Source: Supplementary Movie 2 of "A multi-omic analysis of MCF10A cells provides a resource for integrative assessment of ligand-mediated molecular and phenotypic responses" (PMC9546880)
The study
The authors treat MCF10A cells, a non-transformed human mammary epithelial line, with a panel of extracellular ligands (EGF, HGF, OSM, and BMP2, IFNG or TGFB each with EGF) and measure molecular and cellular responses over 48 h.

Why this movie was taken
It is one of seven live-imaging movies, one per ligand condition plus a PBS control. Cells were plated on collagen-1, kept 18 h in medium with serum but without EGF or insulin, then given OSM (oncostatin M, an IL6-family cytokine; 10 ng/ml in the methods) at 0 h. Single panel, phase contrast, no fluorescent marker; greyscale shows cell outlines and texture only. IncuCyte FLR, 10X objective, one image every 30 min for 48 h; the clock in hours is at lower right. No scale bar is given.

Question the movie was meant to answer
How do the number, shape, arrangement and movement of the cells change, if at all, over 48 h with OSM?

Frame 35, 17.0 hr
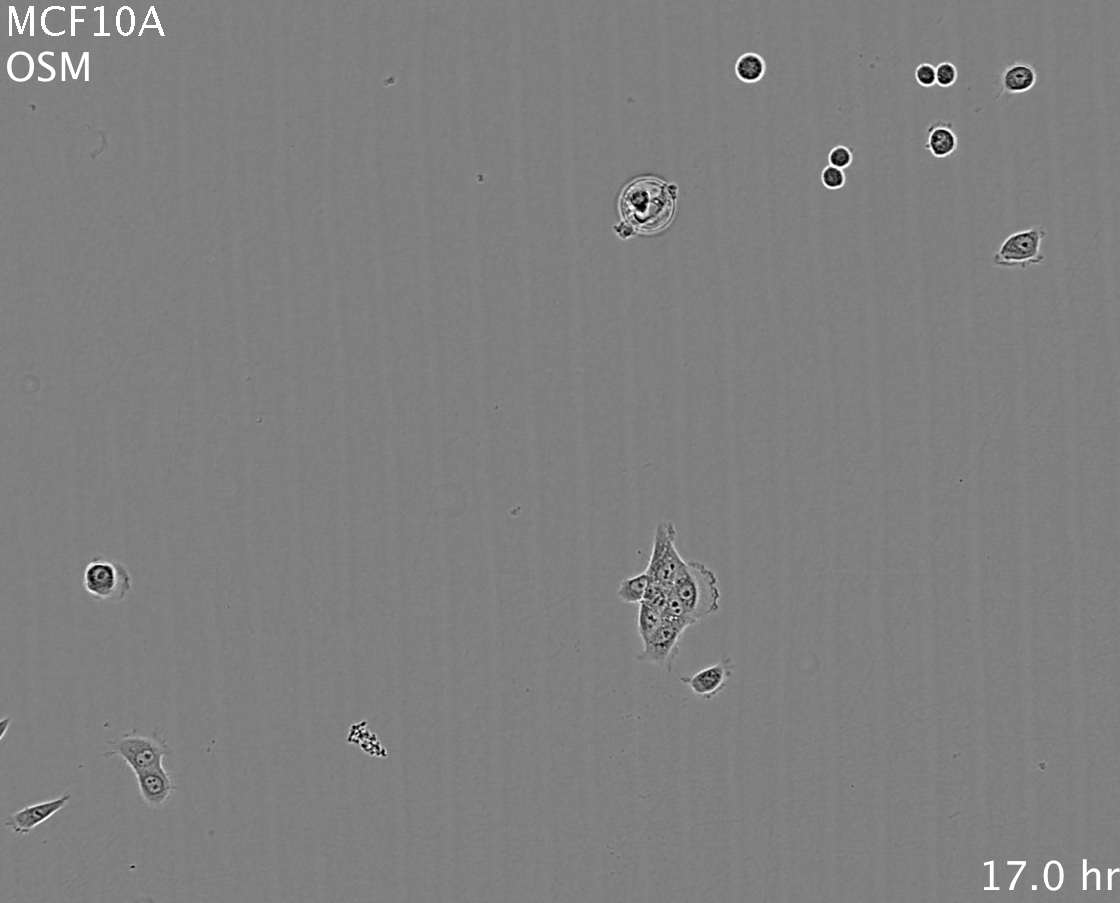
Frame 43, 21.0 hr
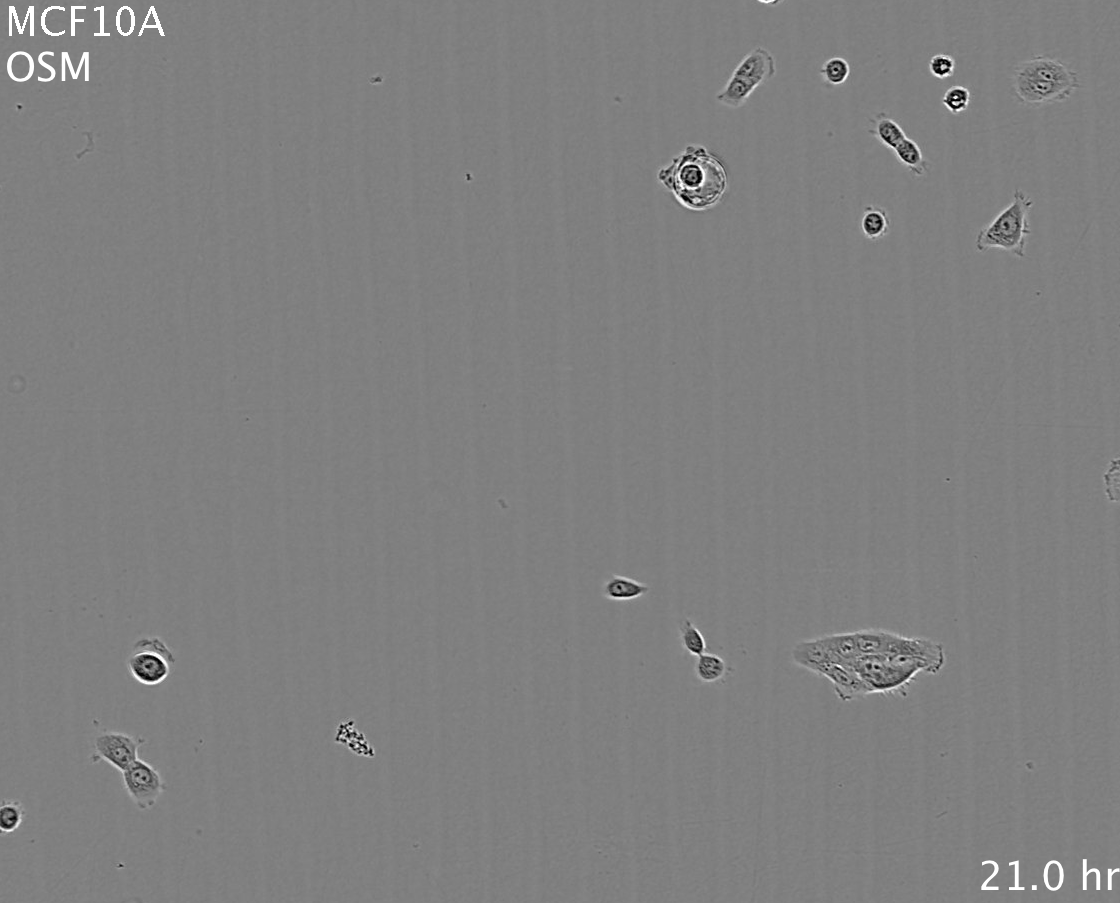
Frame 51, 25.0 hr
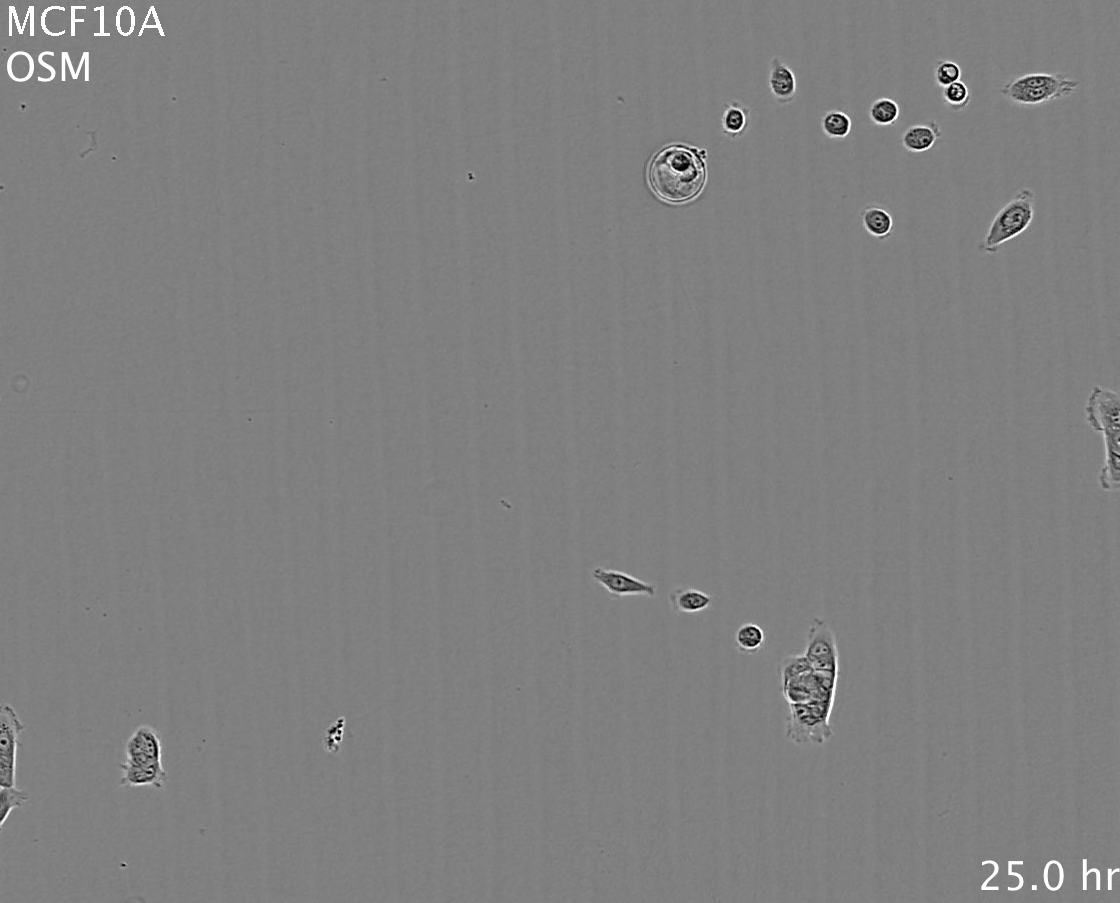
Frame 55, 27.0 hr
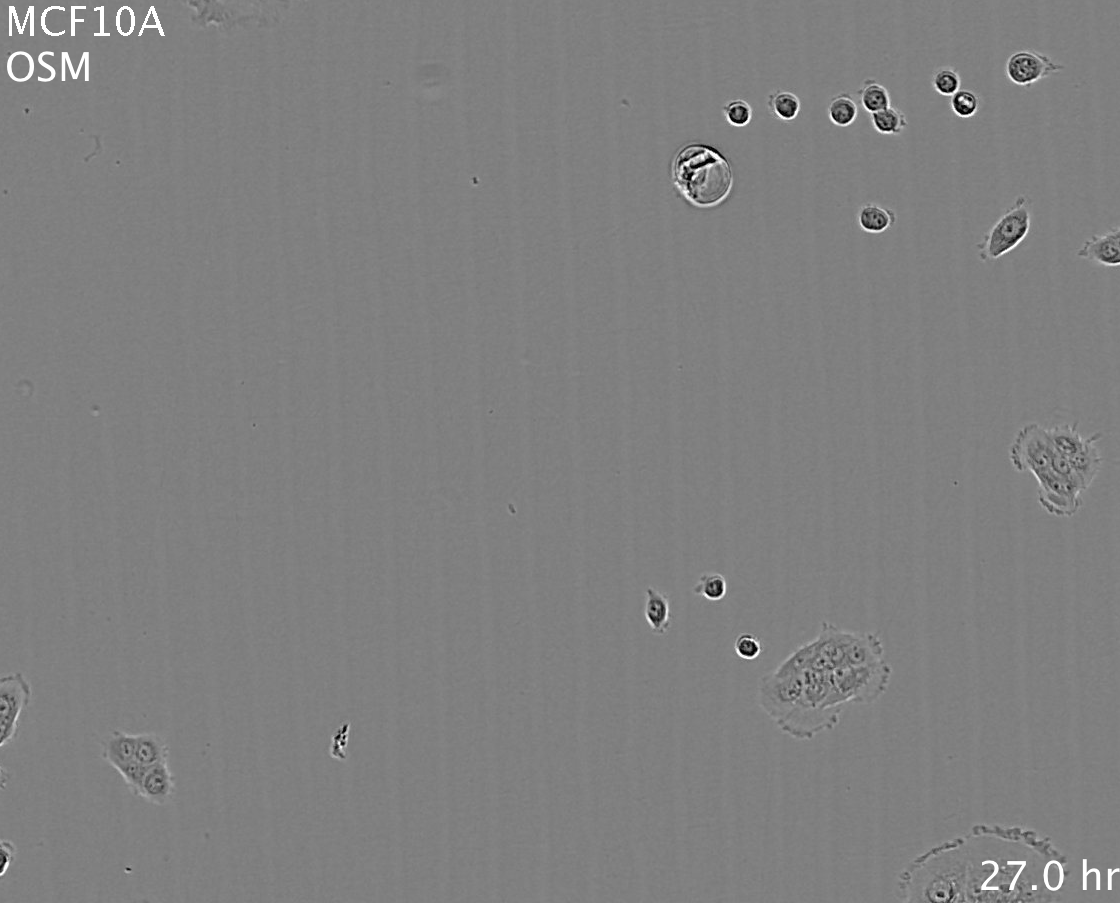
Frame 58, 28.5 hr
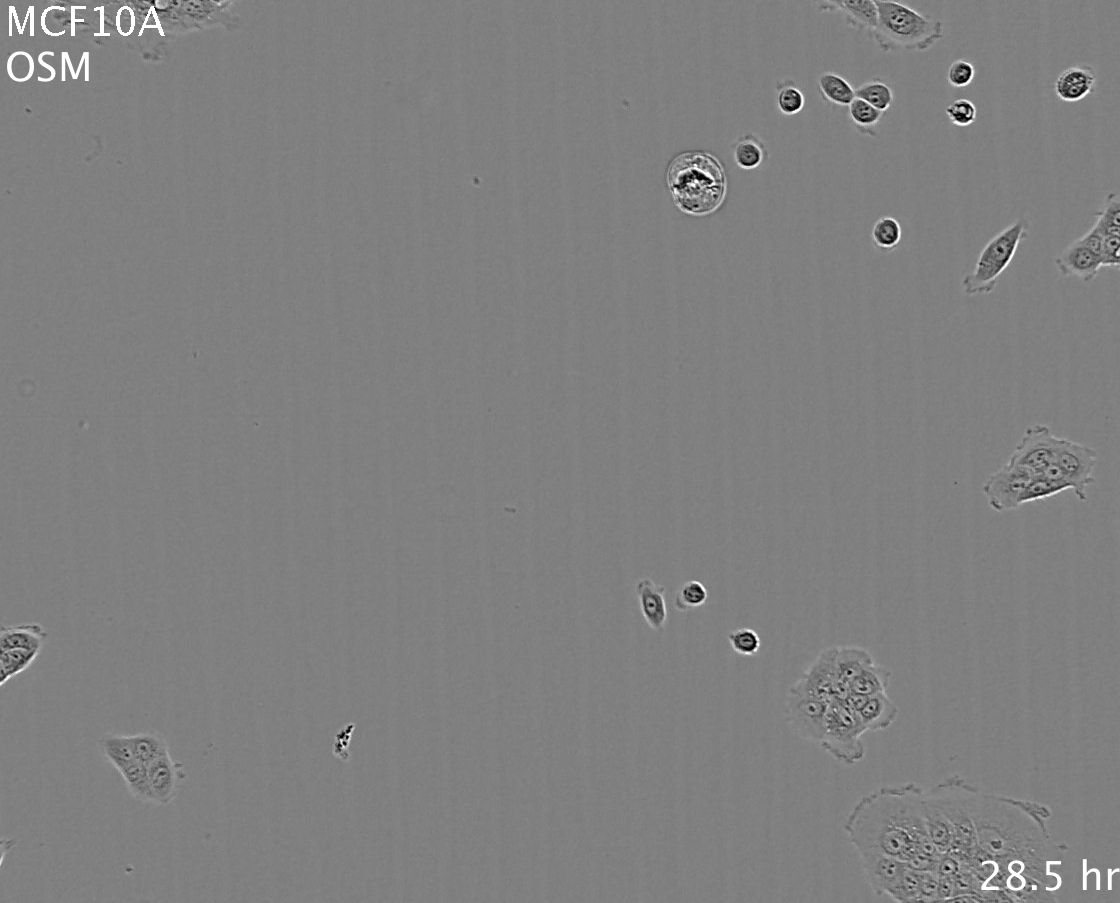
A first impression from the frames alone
A poorly spread single divides again after only about 14-16.5 h without added EGF or insulin. Seen: the upper-area mitoses occur at 16-18.5 h. One small cell from that cluster can be followed as an isolated cell from 19 h, staying near one place until it splits by 32.5 h. If it was born in that burst, its interdivision time is about 14-16.5 h. Established: MCF10A cells depend on EGF and insulin for rapid cycling. Inference: OSM may support a short cycle, or the cell may divide with little growth, since its daughters are among the smallest bodies in view. This would be stronger evidence of proliferation than the first burst, because the whole cycle falls after OSM addition. Its exact mother is not certain between 17.5 and 19 h.

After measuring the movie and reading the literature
Isolated cell completes an ordinary 15.5-hour cycle
One small, barely spread human breast cell in oncostatin M was born and divided again 15.5 hours later after regaining about its mother's size, but this is a typical cycle length, and cells without any added growth factor also managed a second division after about 17.5-20 hours.

First, the result that goes against the stronger claim. The first reader said the idea would be weakened if PBS cells cycled as fast. In the PBS movie, two neighbouring cells divide at about 1.5-2 and 4.0 h and form a four-cell strip; one rounds at 20.0 h and a clear doublet appears at 21.5 h. Whichever cell it was, that is about 17.5-20 h, only a little longer than the OSM cell. Rounded, mitosis-like cells also appear in a PBS cluster at 23.5-28.0 h. So a short interval alone does not show that OSM drives cycling.

The observation itself holds, for one cell. In the OSM movie a mother divides at 17.0 h. Its lower daughter stays small and barely spread. At every frame to 29.5 h it is tracked with no other object within 75 px. It touches a larger spindle cell at 30.0-30.5 h, is told apart by size, and is two cells by 32.5 h. The interval is 15.5 h, give or take half an hour, and the mother is no longer uncertain.

It did not divide while shrinking. Its mitotic radius is 10.8-11.8 px against 11.2 px for its mother, and its outline grew by about a third. One daughter is small because the split appears unequal. Volume is inferred from a phase halo, not measured.

The length is ordinary. A sister paper on this dataset gives about 12-20 h. Other lineages in this movie gave about 13.5 h (moderate confidence) and 18.5 h. One neighbour born at 17.5 h took about 29.5 h; a second is secure only as undivided for 18.5 h, because it then joined a cluster.

What may still separate OSM from PBS is later cycling. The OSM cell's whole cycle lies between 17.0 and 32.5 h. In PBS I saw no division after 28.0 h, and two pairs born at 11.0 and 12.5 h stayed undivided to 48 h. The paper's counts agree: OSM rises again after about 18 h, PBS and OSM plus ruxolitinib flatten. For this single cell, dependence on OSM remains inference.

The source paper reports OSM-driven proliferation and marks mitoses on tracks. What remains is one example of a rounded, isolated cell that cycled at a normal pace. Interdivision time against spread area, in replicate OSM and PBS fields, would test whether that is common.

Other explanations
1. Residual growth-factor or serum memory, or neighbour signals, without need for OSM: about 35%. For: the PBS second divisions above. Against: the OSM cell was born at 17.0 h and divided at 32.5 h, later than any division I saw in PBS; 4 of 4 PBS cells born at 11-12.5 h did not divide again.
2. Division with little growth: about 5%. For: one very small daughter (7.8 px); this cell's mitotic radius at frame 64 is slightly below the mother's. Against: radius at frame 65 is above the mother's, and area rose by about a third. Halo radius is not true volume.
3. Swap with the spindle cell at frames 61-62: about 2%.
4. Wrong mother: under 1%.
Rival 1 concerns the cause only and is compatible with an ordinary cycle length.

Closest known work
PMC10160022 (opened passages) is nearest: same live-imaging dataset, 'a typical cell division time of ~12-20 h'; it also says PBS cells did not proliferate. Same: 15.5 h fits. Differs: no OSM single-lineage value and no link to spreading. Left as new: only one worked lineage of a poorly spread cell.
PMC9546880 (source, opened): OSM proliferation and JAK/STAT dependence; no intervals found.
PMC12496203 (opened passages): OSM alone modestly proliferative in MCF10A, by counts.
PMC6478688 (abstract only): asymmetric division and cycle variability, MDCK.
PMC8343065 (abstract only): review of cycle variability.
PMC12485869, PMC13720081 (abstracts only): OSM collective migration.

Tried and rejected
My first reading that PBS cells show no second division was wrong: small montages missed it, and full-size full-rate crops found it. The claim of more than 30 h for a second neighbour was withdrawn to 18.5 h after a check. Wrong mother and division without growth were tested and not favoured. Automatic tracking failed at frames 61-62. The sister was lost in a cluster after about frame 52. The EGF movie was not found in five openings. HGF, IFNG+EGF and OSM Movie 8 intervals were not measured.

